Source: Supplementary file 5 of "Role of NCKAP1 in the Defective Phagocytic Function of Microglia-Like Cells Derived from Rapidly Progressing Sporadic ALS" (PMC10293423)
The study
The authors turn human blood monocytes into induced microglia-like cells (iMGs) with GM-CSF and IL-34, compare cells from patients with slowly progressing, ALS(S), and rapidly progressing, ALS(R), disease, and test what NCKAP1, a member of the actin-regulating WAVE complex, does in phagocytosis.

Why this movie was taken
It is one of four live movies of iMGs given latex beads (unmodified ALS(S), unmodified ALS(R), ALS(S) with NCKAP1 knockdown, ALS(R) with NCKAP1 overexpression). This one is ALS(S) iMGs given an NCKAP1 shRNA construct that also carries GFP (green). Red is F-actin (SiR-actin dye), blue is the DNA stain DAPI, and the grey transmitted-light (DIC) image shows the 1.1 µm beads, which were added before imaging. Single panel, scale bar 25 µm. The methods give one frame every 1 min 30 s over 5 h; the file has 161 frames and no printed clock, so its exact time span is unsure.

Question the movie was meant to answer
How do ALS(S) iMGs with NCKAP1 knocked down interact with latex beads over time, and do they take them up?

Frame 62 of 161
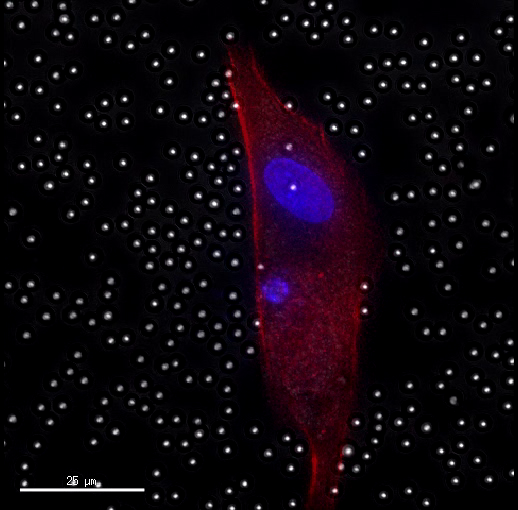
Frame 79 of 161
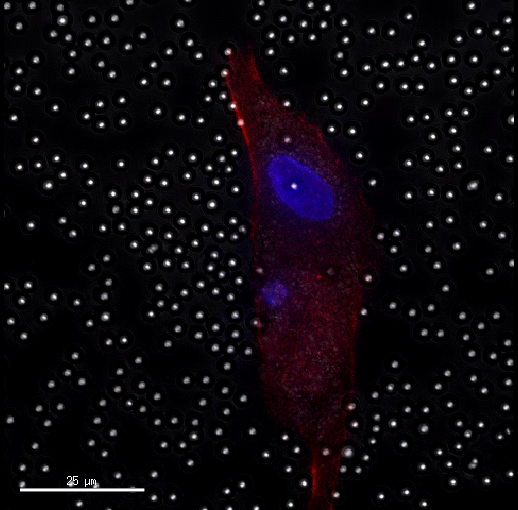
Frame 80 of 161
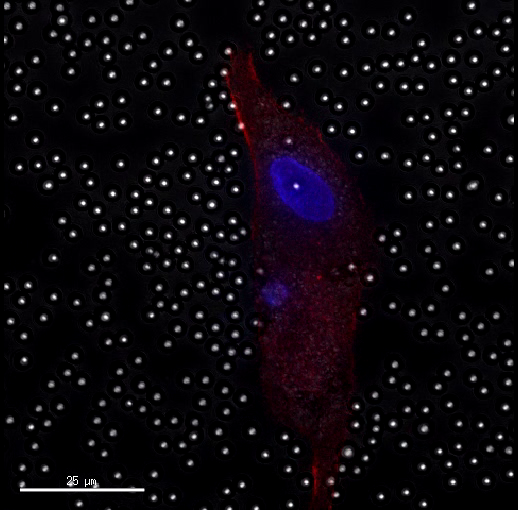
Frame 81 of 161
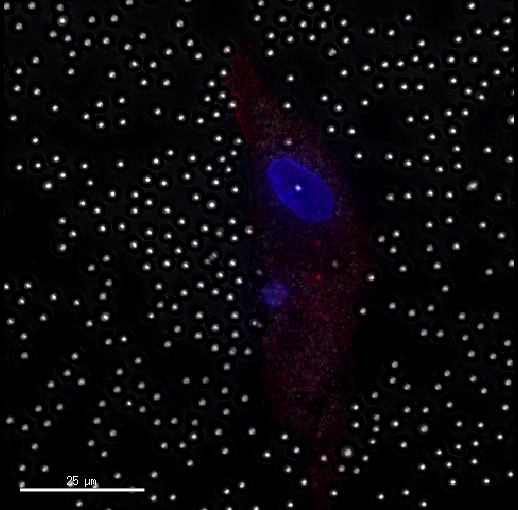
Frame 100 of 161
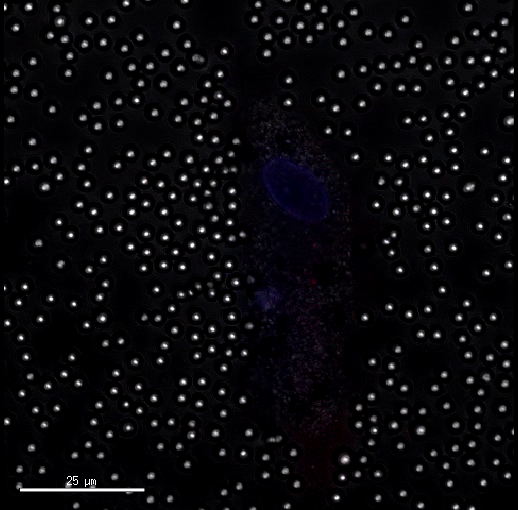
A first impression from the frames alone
DAPI and diffuse SiR-actin appear to rebound briefly after the abrupt actin loss. At frame 81 the cable and general SiR-actin signal are very dim and the oval nucleus is dull. At frame 83 the nucleus looks clearly brighter and SiR-actin looks brighter but diffuse across the cytoplasm, with no cable. Both then fall again by frame 92. Substrate beads look equally sharp throughout. The notes describe a one-way decline and do not explain this. DAPI enters leaky cells better than intact ones, so a short surge as swelling starts could mark the moment the membrane becomes permeable, with SiR-actin moving off the cable into a diffuse pool. A one-frame illumination or focus dip at frame 81 is the main alternative.

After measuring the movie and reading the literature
Nuclear flash is display scaling; blister is real
The dying cell's nucleus does not brighten again after its actin cable disappears, an impression created by how the frames were displayed, but a small smooth blister of actin-dye signal does swell from the cell edge for a few minutes, as it also does in two of the three companion movies.

The first reader saw the nucleus and whole cytoplasm of an NCKAP1-knockdown cell brighten two frames after its actin cable vanished, and suggested that stain was rushing into a newly leaky cell. It is not. No viability dye or unilluminated control exists, so leakiness itself cannot be tested, but the predicted rise is absent: nuclear DAPI falls in every frame from 76 to 105, from 107.6 at frame 81 to 92.5 at frame 83 and 42.8 at frame 92. Cytoplasmic red stays at 16-17 after halving; total red recovers by only about 5%. Beads and background are steady, excluding a lamp or focus dip.

The impression came from the display. The contact sheets split between frames 81 and 83 and are brightened separately. Rendering the same two lists reproduces a brighter frame 83; one shared sheet shows it dimmer. The exact scaling rule was not recovered.

One part is real but local. As the cable is lost, a smooth red patch grows at the right edge, from 8.6 at frame 81 to 22.4 at frame 88, and fades by frame 99. Only 10-13% lies beyond the former outline. The scan finds no such rise at frame 77 and 2,500 pixels at frame 85; early cell movement gives larger rises, so timing and texture, not size, identify it. A bead above the nucleus leaves focus or detaches together with it. A cytosol-filled blister on a swelling, dying cell is the inferred reading.

Actin texture collapses in 4 of 4 movies, and a blister accompanies it in 3 of 4: this cell, an unmodified ALS(R) cell and an NCKAP1-overexpressing cell. The unmodified ALS(S) cell, the direct control, loses texture without a visible blister, so with one cell per condition an effect of knockdown on its form cannot be excluded. DAPI begins to fall before the blister in 3 of 3 blistering cells, so it is no clean marker of rupture. Light and dye toxicity is the most economical cause, but untested.

The passages retrieved give no account of death, blebbing or dye loss. Figure 5f shows this cell intact at "300 min", resembling frames 62-74; the ALS(R) "300 min" panel shows a blistered cell resembling a frame clocked at about 1 h 28 min. These matches are by eye.

Swelling and blebbing with actin loss in dying glia are established (PMC8293990), as is the hazard of UV-excited DNA dyes (PMC11468280). The rebound is an artefact; the blister is ordinary.

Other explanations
1. DAPI surge through a leaky membrane: predicts nuclear blue rising at f81-87. It falls from 107.6 to 68.9; during the blister it also falls in file 4 (47.1 to 18.1, f56-60) and file 6 (126.7 to 106.3, f100-106). 0 of 3 blistering cells. About 1%.
2. One-frame lamp or focus dip at f81: predicts all channels dipping, then recovering at f82. Beads 216, 215, 213 at f80-82; nucleus lower still at f82. About 1%.
3. Global release of SiR-actin from cable to a diffuse pool: predicts cytoplasmic red rising or total red holding. Total halves, cytoplasm stays flat. A local contribution cannot be separated from bulging into the focal plane: about 25% as contributor.
4. Focus change alone makes the patch: against it, substrate bead sharpness is steady and nuclear area stays at 2940-3070 px, f80-90. For it, the bead above the nucleus does leave focus, so local height changed or the bead came off. About 7%.
5. NCKAP1 knockdown causes it: the blister also occurs in 1 of 1 unmodified ALS(R) and 1 of 1 overexpressing cell, but is absent in the 1 unmodified ALS(S) cell, the direct control; one cell each cannot exclude an effect on timing or form. About 8%.

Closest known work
Nearest: PMC8293990 (opened by keyword): swelling and blebbing of dying astrocytes linked to cytoskeleton depolymerisation. Same: actin loss with blebs. Differs: chemically induced pyroptosis, astrocytes, no DAPI time course. Left as new: only the cell type and setting.
PMC10293423 (source, opened by keyword): same cells; blistered end state appears in Fig. 5e and 5f but is not named or analysed.
PMC10657445 (opened by keyword): swelling is a classical feature of regulated necrosis and triggers NINJ1. Same: swelling death. Differs: fibroblasts, other triggers.
PMC11468280 (opened by keyword): dye toxicity and near-UV phototoxicity with live Hoechst. Same: hazard. Differs: finds optimised low doses harmless.
PMC8718804 and PMC11503488 (not opened; abstracts only): light- and fluorophore-mediated damage.

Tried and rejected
DAPI surge: no rise at f76-105. Lamp or focus dip: reference flat. Duplicated or spliced frames: none. Nuclear swelling at actin loss: area steady at f80-89, rising to 3215 px at f95, but the threshold follows a fading signal. The same measures do detect the blister, so the missing DAPI rise is not blindness of the method.
Corrections to my own work: in a check the cell masks of files 4 and 6 included background (185,982 and 149,132 px), so their cell-median and texture values are unreliable; re-measured with tighter masks (41,181 and 35,389 px) in a check. A check also compared file 3 after, not across, its actin loss; the scan in a check covers the loss and still finds no comparable patch.
Scaling by bead-inclusive per-channel percentiles was tried as the illusion's mechanism: those percentiles barely change between sheets, so the exact rule is unknown although its effect is reproduced.
Clean permeability timing from DAPI: rejected, because DAPI begins to fall before the blister in 3 of 3 blistering cells (from about f50 here, before f45 in file 4, about f95 in file 6).

